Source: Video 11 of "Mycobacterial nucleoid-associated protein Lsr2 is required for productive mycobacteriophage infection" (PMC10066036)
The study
The authors use live-cell fluorescence microscopy to follow phage infection of Mycobacterium smegmatis in single cells and populations, and ask what Lsr2, a bacterial protein that binds and organises DNA, does during infection.

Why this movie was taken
It follows Lsr2 in cells exposed to phage BPs; a companion movie uses another phage, Fionnbharth. The cells carry Lsr2 tagged at its native locus with the fluorescent protein Dendra2 (green). Earlier work with this strain used the tag to show where Lsr2 sits on the host chromosome, where it forms foci near the DNA replication machinery. Phage particles are stained with SYTOX Orange (red). Single panel: fluorescence over phase contrast (grey). Cells are held in a CellASIC microfluidic chamber under flowing medium at 37 °C and given a 1 h pulse of phage (10^7 p.f.u. per ml). The printed clock, read as hours:minutes, runs from 00:00 to 14:00 over 85 frames, about 10 min apart. Scale bar 5 µm.

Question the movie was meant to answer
Does the distribution of Lsr2 inside the cells change after exposure to phage BPs, and if so, how and when?

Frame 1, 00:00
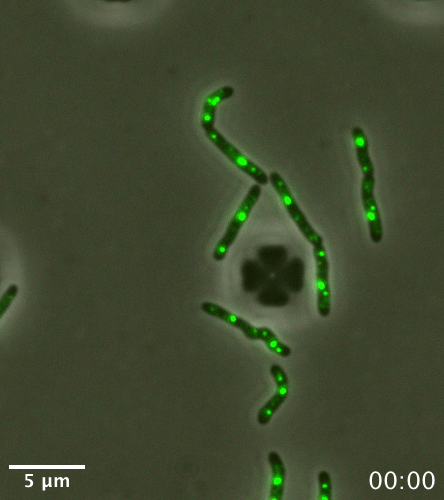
These Mycobacterium smegmatis rods carry a chromosome organised by Lsr2, an H-NS-like protein that, in other work, bridges AT-rich DNA and silences many genes, including horizontally acquired ones. Lsr2-Dendra2 therefore reports where the protein is concentrated on the nucleoid. Here most cells hold one or two dominant Lsr2 foci plus several small ones over a weaker, uneven signal along the cell body, while the extreme poles are largely empty, as expected if the protein follows DNA rather than filling the cytoplasm. The large foci probably lie near replication machinery, as reported for this strain, but no replisome marker is present to confirm it.

The population looks intact and probably growing. Rods several micrometres long are phase-dark, and some are kinked or narrowed partway along with Lsr2 foci on both sides, consistent with mycobacteria completing division and daughters bending apart at the septum. Mycobacteria elongate at their poles, so later frames can test growth.

No SYTOX Orange-stained phage is evident on any cell, so this serves as the pre-response baseline. BPs must adsorb, inject DNA and use host machinery to replicate; the experiment asks whether Lsr2 then leaves this chromosomal pattern, perhaps by gathering on phage DNA, and when. Normal foci will also split and move with the cell cycle, so infection must produce something distinct.

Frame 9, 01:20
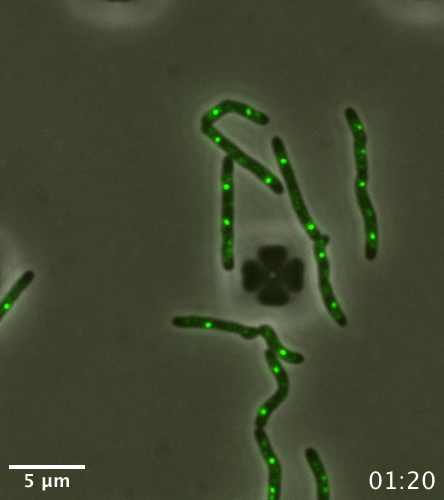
The cells keep running their normal cycle: they elongate, and their dominant Lsr2 foci divide and separate, which is best explained by chromosome replication and segregation. Rods lengthen by roughly a third in 80 minutes, confirming the growth suspected earlier. In several cells, one large focus resolves into two by about 00:30 to 00:40, and the pair then moves apart, reaching more than 4 µm in the longest cells. The hooked cell's upper arm splits its focus later, by about 01:00, so the timing follows each cell's own cycle rather than a shared stimulus.

The foci also become smaller and dimmer across the whole population, including in the hooked cell's upper arm and the rightmost chain before their foci split. Bleaching, or recovery from loading into the chamber, therefore probably contributes more than sharing of Lsr2 between sister chromosomes, so brightness is a poor guide to Lsr2 amount in this first hour. At the kinks, daughters hinge more sharply and one pair shows a step at its junction, consistent with septal separation.

No stained phage is evident, and no cell shows a distinct infection-like redistribution. Unseen adsorption or early infection remains possible.

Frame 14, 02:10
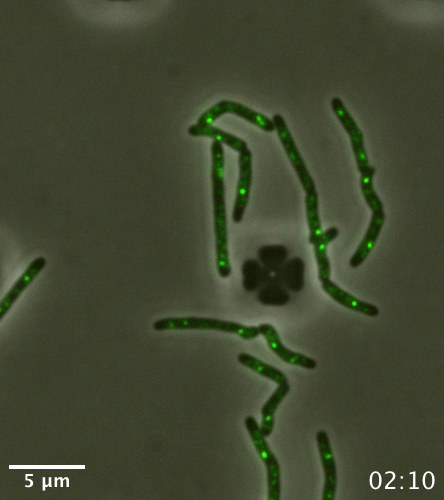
The cells are still growing and dividing, with no convincing infection response. Lsr2 foci keep duplicating on separate schedules: the horizontal rod resolves one focus into two by about 01:40, and its neighbour across the junction does so near 02:00. In the straight rod, the foci move from about 2.3 to 4.6 µm apart by 02:00, as expected for segregating sister chromosomes.

Daughters separate by hinging. The rightmost chain bends sharply between 01:40 and 01:50, resembling the abrupt V-snapping known in mycobacteria, where residual outer wall gives way. At a central junction, a short stub lengthens to roughly 1 µm; it is probably a daughter's new pole growing past its sister rather than a true branch.

By 02:10, the dominant upper foci in the straight rod and its long neighbour have weakened into small spots. In uninfected cells of earlier work, major Lsr2 foci often turn from compact to ragged and blurred during a normal cycle (PMC7858621), so this fading needs no infection; focus drift is also possible, and persistence matters. No stained phage is evident.

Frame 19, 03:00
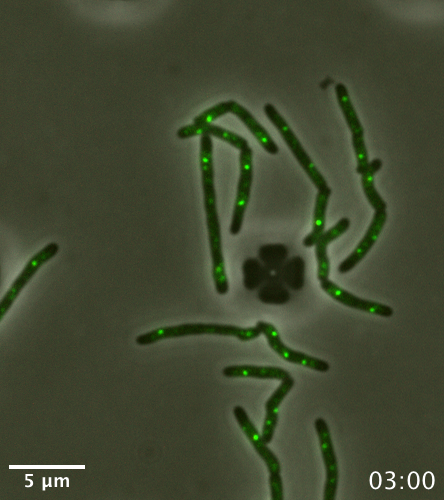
The cells are still replicating and segregating chromosomes, and the fading noted at 02:10 now looks temporary rather than an early infection response. The straight rod regains a compact upper Lsr2 focus by 02:40. Its long neighbour forms a close pair by 02:20 that separates to about 3 µm by 03:00. Reversible loosening and recompaction of the same Lsr2-DNA complex would explain the return; replisome turnover is less likely, because in other work major foci persist at the start and end of the cycle, when the chromosome is not replicating (PMC7858621). Focus drift remains possible.

Other cells follow their own schedules: the hooked cell's lower arm splits its focus near 02:40, with the pair about 2.4 µm apart by 03:00, and the end cell of the central chain also gains two separated foci.

The stub at the central junction reaches roughly 2 µm and contains Lsr2 foci from 02:40, while a shorter pole projects on the opposite side. This supports sister cells growing past each other at their new poles, and the rightmost chain is developing a similar stub. No stained phage or distinctive Lsr2 redistribution is evident.

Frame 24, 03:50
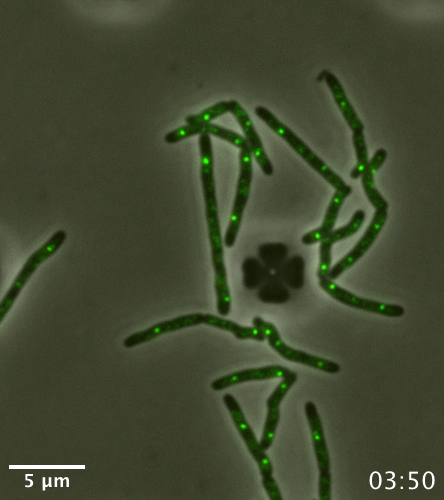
The population is still growing, segregating chromosomes and separating daughters, with no coordinated Lsr2 redistribution and no stained phage. In the lower hooked arm, the Lsr2 pair moves from about 2.4 to 4 µm apart, while the folded chain's upper arm gains two dominant foci by 03:20 that reach about 3 µm by 03:50.

Separation comes in abrupt steps against gradual elongation. The other hooked arm swings inward by 03:10, and the horizontal rod acquires a mid-cell kink between 03:20 and 03:30. Both suggest outer wall giving way at a septum. The rightmost chain now carries opposing poles at its junction, supporting sisters growing past each other there too.

Foci can fade or briefly double within 10 minutes: the lower hooked arm's pair dims at 03:20, and its outer focus is bright again by 03:30. Swings this fast fit Lsr2 complexes loosening and recompacting on the chromosome, or moving through focus, and set the ordinary range against which infection must be judged. Only a lasting change would suggest infection.

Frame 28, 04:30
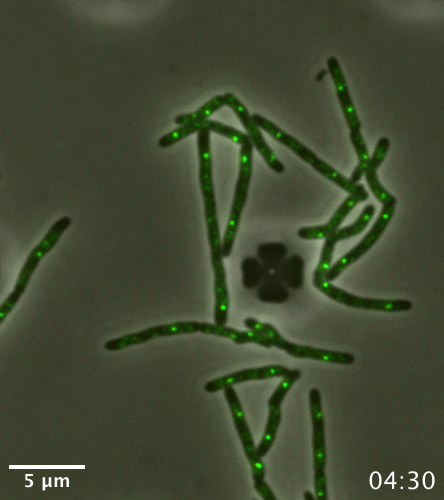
The cells continue replicating, segregating and growing, and Lsr2 still shows no lasting redistribution or stained phage. The uppermost cell carries one clear focus at 04:10, then two about 1.5 µm apart by 04:20. The lower-right rod likewise goes from one dominant focus to a pair about 2.5 µm apart by 04:20, possibly after a weaker second focus escaped detection. These changes, in only some cells, look like duplicated chromosome regions separating rather than a shared response to BPs.

Growth is now making neighbours obstruct one another. The long rod's free pole meets the folded chain; the rod bows at 04:10 and straightens by 04:20, suggesting elastic bending under growth forces rather than an irreversible septal snap. The sister poles at the central junction keep elongating. In the straight rod, the lower Lsr2 focus becomes broad at 04:10 but compact again by 04:30, so this rearrangement or focus shift is not infection evidence. Unseen phage entry remains possible.

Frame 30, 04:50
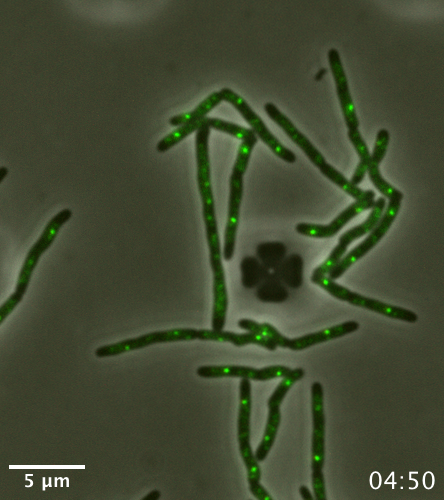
Sister cells at the central junction have now come apart, which confirms that its opposing arms were new poles growing past each other and not a branch. The four-armed crossing of 04:30 is two distinct cells by 04:40, each still bent where they had been joined. The gradual overgrowth followed by sudden release fits a last wall connection failing under growth forces.

Other contacts also shift: the end cell of the horizontal chain swings upward about its junction by 04:40, the long rod's free pole comes clear of the folded chain by 04:50, and the lower horizontal rod develops a mid-cell kink, suggesting another septum giving way.

Lsr2 remains variable. The straight rod's lower focus is compact at 04:40 but diffuse at 04:50, with only small spots above. Focus drift or replication-linked rearrangement could explain this; early infection is possible but unsupported, because similar dispersal reversed earlier. Neighbours retain compact foci, and no stained phage is evident.

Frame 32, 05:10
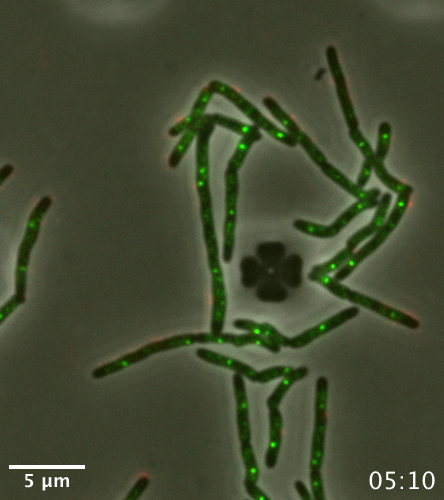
BPs particles have now reached the cells, so the infection clock effectively starts here. SYTOX Orange-stained phage is absent at 05:00, but by 05:10 it dots the edges of many rods, including the uppermost cell, the outer bend of the rightmost chain and several free poles. The signal hugs the envelope and does not fill cells, which fits adsorbed virions and not dye entering dead cells. Exposed flanks carry more than the crowded interior, probably because flow delivers phage there first. Adsorption does not by itself show that DNA has entered.

This corrects my repeated caution about unseen infection: earlier frames were most likely a phage-free baseline, and their fluctuating Lsr2 was ordinary behaviour.

Lsr2 shows no response yet. The uppermost cell's large focus was already weakening at 05:00, before visible phage, while the straight rod regains a compact pair about 0.8 µm apart. Growth and hinging continue, with the lower horizontal rod's kink sharpening.

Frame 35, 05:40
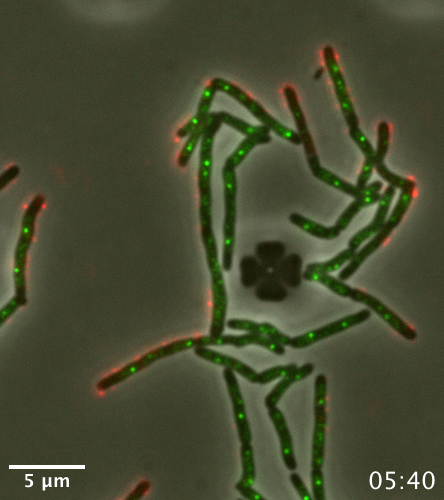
BPs keeps accumulating on the cells, so adsorption is outpacing any visible Lsr2 response. SYTOX Orange particles thicken steadily from 05:10 to 05:40 along outward-facing poles and flanks and at the outer bend of the rightmost chain. Rods facing the interior stay nearly bare, which supports limited delivery to sheltered surfaces.

One daughter may be reacting differently. The long diagonal rod snaps at mid-cell by 05:20, and its outer half then carries a diffuse SYTOX Orange haze inside while its Lsr2 foci shrink to faint spots. Its sister across the kink keeps its foci and little haze, as expected if a septum already separates them. The haze could be dye entering with phage DNA or through a compromised envelope, or out-of-focus virions.

Heavy adsorption alone does not disperse Lsr2: the phage-coated uppermost cell regains several foci by 05:40. The folded chain's inner-end focus fades at 05:30 and returns, so brief dimming remains ordinary. Growth and hinging continue.

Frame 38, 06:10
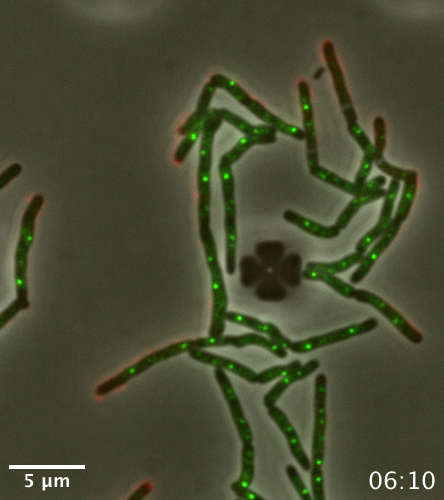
The phage pulse appears to have ended, about an hour after particles first reached the cells. SYTOX Orange-stained BPs still stud exposed flanks at 06:00, but by 06:10 only a thin, mostly smooth rim remains, with the total signal down by about 60% in 10 minutes. In the companion movie, stained Fionnbharth loses less than a tenth at the same step, which argues against bleaching. BPs is probably held more loosely and washes away; DNA ejection could contribute.

The daughter I flagged as possibly reacting has recovered: its internal haze clears and a bright Lsr2 focus appears by 06:00 and persists, with smaller foci along the cell. This argues against a ruptured envelope. The focus could mark host replication or early infection, but its size is ordinary.

The uppermost cell goes the other way, its Lsr2 foci weakening at 06:00 and nearly gone at 06:10, leaving a diffuse SYTOX Orange haze. Pale bands at the base of both cells may be septal gaps opening between daughters, or cytoplasm drawn back from the septum by lost turgor. Lsr2 dispersal on infection is possible but must persist to count, since sheltered neighbours keep compact foci.

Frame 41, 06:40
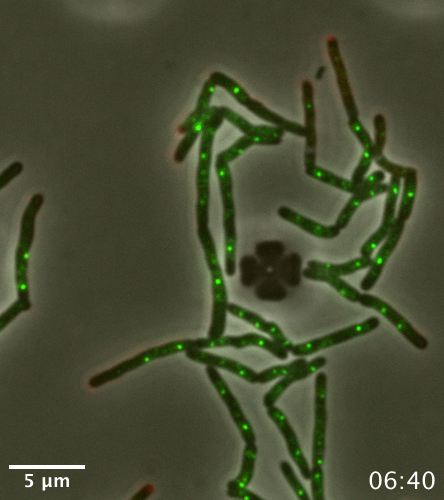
A few of the most phage-exposed cells are diverging from the rest, about 90 minutes after BPs first reached them: they hold few or weak Lsr2 foci, while most cells keep compact ones. The uppermost cell still shows only faint specks in a diffuse SYTOX Orange haze at 06:40, so its dispersal has now lasted about 30 minutes. The flagged daughter's recovery was brief, correcting my last note: its bright focus is weak by 06:20 and stays so, while its sister across the pale septal band keeps a strong focus. Envelope damage could explain haze plus fading better than a general infection response.

Elsewhere compact foci are growing. One enlarges at the crossing beside the folded chain by 06:30, where overlapping cells confuse it, but single foci also strengthen in non-overlapping cells: the upper-left rod, the long kinked rod's lower half and the rightmost chain. These remain tight spots like those before phage. In the companion movie, Fionnbharth-infected cells have by this time lost most compact foci to broad Lsr2 patches, so BPs is not driving the same relocalisation here. The SYTOX Orange rim thins further.

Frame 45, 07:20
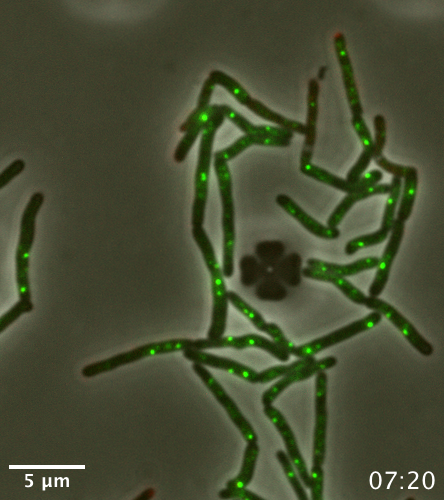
The uppermost cell is rebuilding its chromosomal Lsr2 pattern, so its dispersal was not a one-way step toward lysis. Several foci reappear along it by 07:10, including one bright spot near its free pole, while its SYTOX Orange haze fades. Transient envelope stress, an aborted infection or focus drift could explain the dip. The flagged daughter still holds only a small focus in a persistent haze, and the inner half of the upper-left rod has now become hazy too, losing its foci while its other half keeps a bright one.

About two hours after phage arrival, Lsr2 elsewhere stays in compact foci, as numerous per cell area as before phage. Some are becoming larger and brighter: the crossing's focus reaches its greatest size so far at 07:10, and the single foci in the kinked rod's lower half and the rightmost chain keep strengthening in otherwise dark bodies. This fits Lsr2 staying on a host chromosome that infection is rearranging, though no DNA or replisome marker tests it.

Sheltered cells keep dividing: the rightmost chain's inner arm swings away from its neighbour, into the colony's interior, by 07:00, suggesting septal release.

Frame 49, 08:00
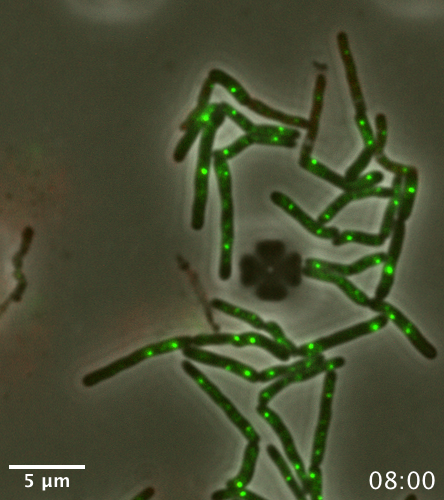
BPs is now completing lytic cycles, bursting its first cells about two and a half hours after particles reached them. A rod at the left margin is replaced by a cloud of released material at 07:40. The lower half of the long kinked rod beside the pillar collapses into a thin ghost by 07:50, and another left-hand cell does so by 08:00. Each goes from intact to burst within one 10-minute interval, as expected if phage lysis proteins abruptly breach the envelope. The clouds carry SYTOX Orange and faint Dendra2 signal, probably spilled DNA and Lsr2.

Both fully visible victims kept compact Lsr2 foci until their last intact frame. The kinked rod's half is clearest: its single focus nearly doubled in signal from 06:00 to 07:40, in a dark, apparently widened body, without spreading. Productive BPs infection therefore does not require Lsr2 dispersal. The simplest reading is that Lsr2 stays in its host chromosomal complex, perhaps as that chromosome condenses.

Its sister across the kink survives, so a septum had probably separated them. The uppermost cell's foci fade again, and the crossing's focus becomes less compact by 08:00; neither lyses.

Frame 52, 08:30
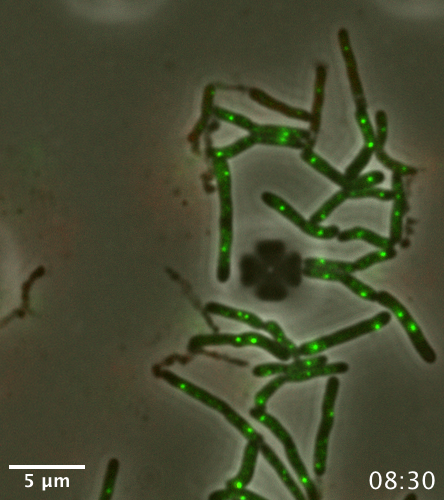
Lysis is spreading through the chain, with at least six cells bursting in 30 minutes, about three hours after BPs arrived. The staggered timing fits separate infections reaching their own lysis points. The upper-left rod's outer half and a bright-focus cell in the rightmost chain go by 08:10, and the long left rod by 08:20. By 08:30 the cells at the crossing, the outer cell of the rightmost chain and the left end of the horizontal chain have collapsed too. Each leaves a ghost or fragments, some with SYTOX Orange haze that probably marks spilled DNA.

Many victims kept one or two compact Lsr2 foci in an otherwise darker body until the last intact frame. The cell in the rightmost chain did so without overlap, its single focus nearly doubling in signal over two hours. Enlarged but compact foci therefore precede lysis in several cells. They resemble ordinary chromosomal foci, and no marker shows Lsr2 moving onto phage DNA.

The hazy uppermost cell and flagged daughter, with weak foci, remain unburst, so dispersal looks like a different fate. In the central side-by-side pair, Lsr2 forms a broader patch by 08:30, possibly overlapping foci.

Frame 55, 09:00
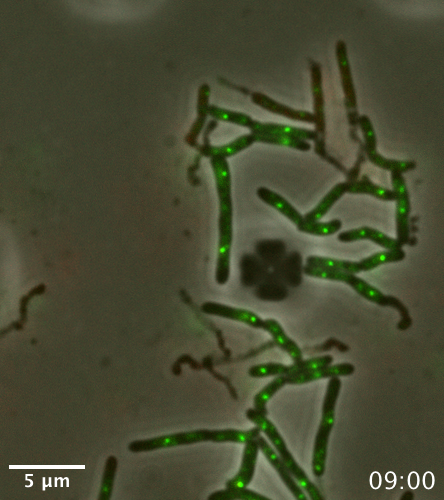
Infected cells keep reaching lysis on their own schedules, with at least six more bursting by 09:00, nearly four hours after BPs arrived. The horizontal chain loses one cell by 08:40 and its right-hand rod by 08:50, when the outer lower-right rod also collapses. Several cells between the uppermost cell and the central junction follow by 09:00, leaving SYTOX Orange haze that is probably released DNA. The right-hand rod shows the sequence: a large, compact Lsr2 focus at 08:40, a shrivelled body still holding diffuse Dendra2 at 08:50, then an almost empty ghost. Lsr2 apparently escapes within minutes of envelope failure.

The two hazy cells at the top survive although adjoining cells with compact foci burst. Dispersed Lsr2 therefore still looks like a non-lytic or delayed fate.

The broad patch in the side-by-side pair resolves into separate foci, so it was probably overlap rather than lasting aggregation. The long left rod swings freely, probably released when its neighbour collapsed.

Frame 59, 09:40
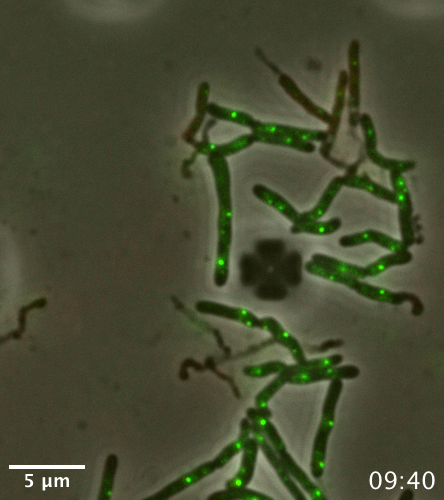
Lysis has paused: no additional intact cell clearly bursts between 09:00 and 09:40, whereas at least a dozen did so in the previous 80 minutes. The first infection round has probably run its course, leaving cells that escaped, resist or are infected more slowly. Newly released BPs could start a second round, and if it keeps the earlier delay of about 2.5 hours, bursts should resume from around 10:10.

Survivors still appear active. The upper side-by-side pair extends slightly, perhaps pushing its hazy neighbour toward the uppermost cell, and the lower-left rod swings steadily about its junction. The haze-filled cells, at least three of them, keep only weak Lsr2 foci and show no obvious growth, so injury or arrest remains plausible.

Most Lsr2 changes are reversible: the central diagonal cell alternates between one focus and two. The long rod is worth following, because its upper focus broadens by 09:20 and that region lacks a dominant focus at 09:40, while its lower focus stays compact.

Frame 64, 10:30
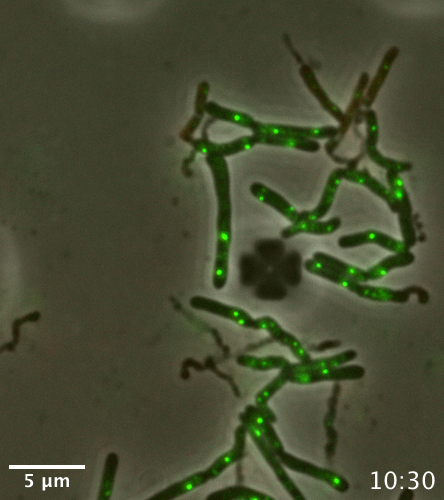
BPs is still killing cells, though slowly: two more burst in this interval. A short cell in the lower cluster collapses to a thin ghost by 09:50, and the lower-right rod follows between 10:20 and 10:30. I declared the first round finished too early, since the 09:50 burst is probably a late first-round infection; the later one fits either that or a second round seeded by released phage. Both victims kept compact Lsr2 foci in an otherwise dark body until their last intact frame, one dominant spot in the short cell and two in the rod.

The long rod is now a stronger candidate for infection. Its small mid-cell focus enlarges from 09:50 and stays large, about 2.4 µm from the compact lower one, while the broad upper half remains without a dominant focus. The host nucleoid withdrawing into the lower half would give this pattern, with Lsr2 still bound to it; Lsr2 does not spread into the broad patches seen with Fionnbharth in the companion movie.

Uninfected or not-yet-lysing cells keep growing: a sister pole lengthens at the central junction, and a lower rod snaps outward at 10:30. The hazy cells swing but survive, with little Lsr2 recovery.

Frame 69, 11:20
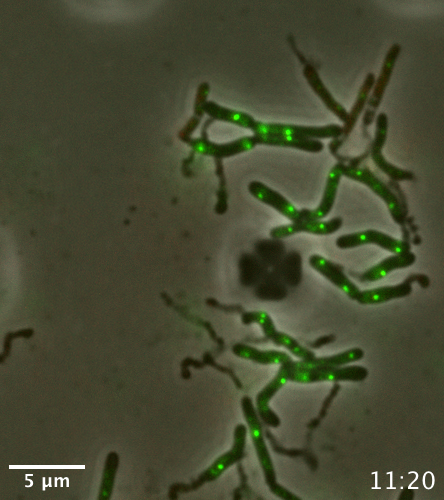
BPs lysis has accelerated into another wave: at least four cells burst by 11:00 and at least three more by 11:20. This comes about 2.5 hours after the heavy lysis around 08:10 to 08:50, close to the earlier infection-to-burst delay, so a second round seeded by released phage is now the best explanation. Progeny would probably be unstained, which could explain why no new SYTOX Orange rim preceded it, but slow first-round infections remain possible.

The long rod supports its candidacy: it keeps its enlarged mid-cell Lsr2 focus and a second compact one through 10:50, then is a ghost by 11:00 with faint Dendra2 haze nearby. The outer rod of the lower chain bursts at the same time with two close foci in a dark body, and the rightmost chain's vertical rod goes by 11:20 after carrying a cluster of bright foci. Compact Lsr2 foci thus last to the end, as they would if the protein stays on host DNA; surviving cells hold similar ones. The upper member of the side-by-side pair, gone by 11:20, showed at most a modest focus, although overlap makes it hard to assign.

The hazy cells remain unburst with weak foci.

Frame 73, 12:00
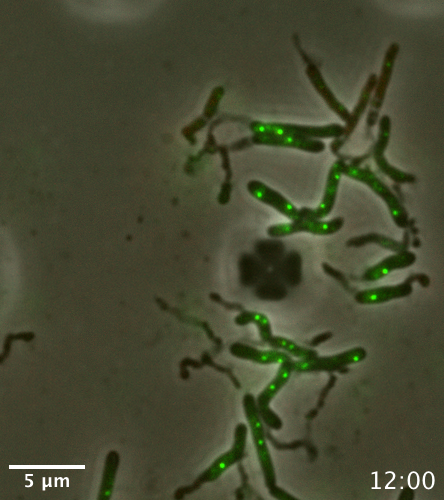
BPs' second wave of lysis continues at a steady pace, with at least five more cells bursting by 12:00. The diagonal rod beside the pillar and a rod in the lower cluster collapse by 11:30, the upper arm of the looped chain by 11:40, and its lower arm and the kinked rod at the right by 12:00. Most victims kept one or two compact Lsr2 foci until the last intact frame, with no final dispersal. The diagonal rod's ghost holds faint Dendra2 at 11:30 and almost none by 11:40, supporting rapid Lsr2 leakage.

The diagonal rod's sister survives across the septum with one dominant focus in a dark body, as does a neighbour; these are the next candidates for lysis. Elsewhere a single focus becomes two in the long lower rod, which are about 1.2 µm apart by 12:00, resembling chromosome segregation, although infection is not excluded.

Hazy cells still do not burst; the left pair swings when its neighbour lyses, probably because a mechanical tether was lost.

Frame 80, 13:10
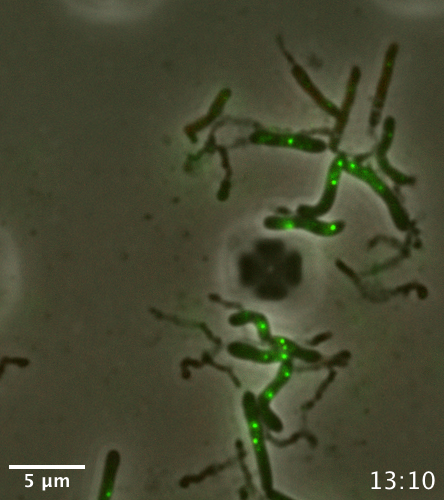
BPs' second wave keeps killing cells, with six more bursting by 13:10. Both next candidates have gone: one by 12:10, its dark-bodied partner by 12:30. The central diagonal arm also collapses by 12:10, a lower-left rod by 12:20, and a long lower-cluster rod and the two-focus member of the upper pair by 13:10. That last cell kept two large, steady Lsr2 foci in one half and little Dendra2 in the other, while the lower-cluster rod's end focus disappeared by 13:00, just before lysis.

The central survivors are developing a similar asymmetry. In one, two Lsr2 foci converge from about 2.2 to 1.3 µm, leaving a dark lower half; its neighbour loses the focus at its far end and keeps signal nearer the junction. Segregation should do the opposite, so these cells are probably infected. Because the foci stay compact and merely draw together, Lsr2 is probably still on the host chromosome, which infection may be compacting or pushing aside; without a DNA marker this is a guess. The long lower rod's foci have also failed to separate, weakening my segregation reading there. The hazy cells remain unburst.

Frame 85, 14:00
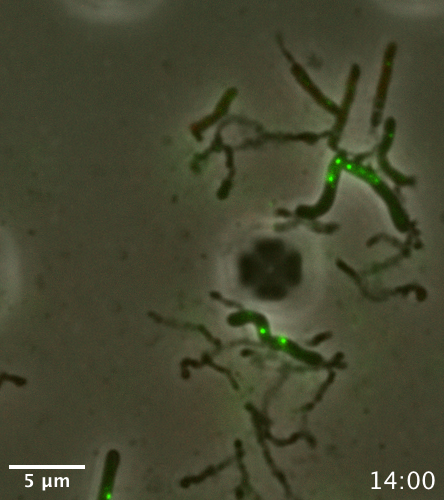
BPs' second wave destroys most of the remaining normal-looking cells, with at least five more lysed by 14:00. The horizontal upper rod and the lower cluster's connecting rod collapse by 13:30, the left-pointing rod and long lower rod by 13:50, and the rod above the pillar by 14:00. The long rod's burst supports infection over segregation for its close Lsr2 pair. The horizontal rod's focus fades by 13:20, one frame before collapse, so focus loss can occasionally precede lysis, though most victims keep foci to the end.

Most of the bright survivors look infected. In the curved lower pair, neighbouring small foci resolve into one bright focus in each arm beside the junction, leaving both outer portions dim; the central pair keeps its asymmetry. Lsr2 remains in compact foci to the last, as expected if it stays with the host chromosome and its replication machinery, perhaps as infection condenses or displaces the nucleoid. No replisome, host-DNA or phage-DNA marker confirms which. One rod at the lower edge, only partly in view, stays intact with a focus. The hazy cells stay unburst with weak foci, probably injured or arrested.

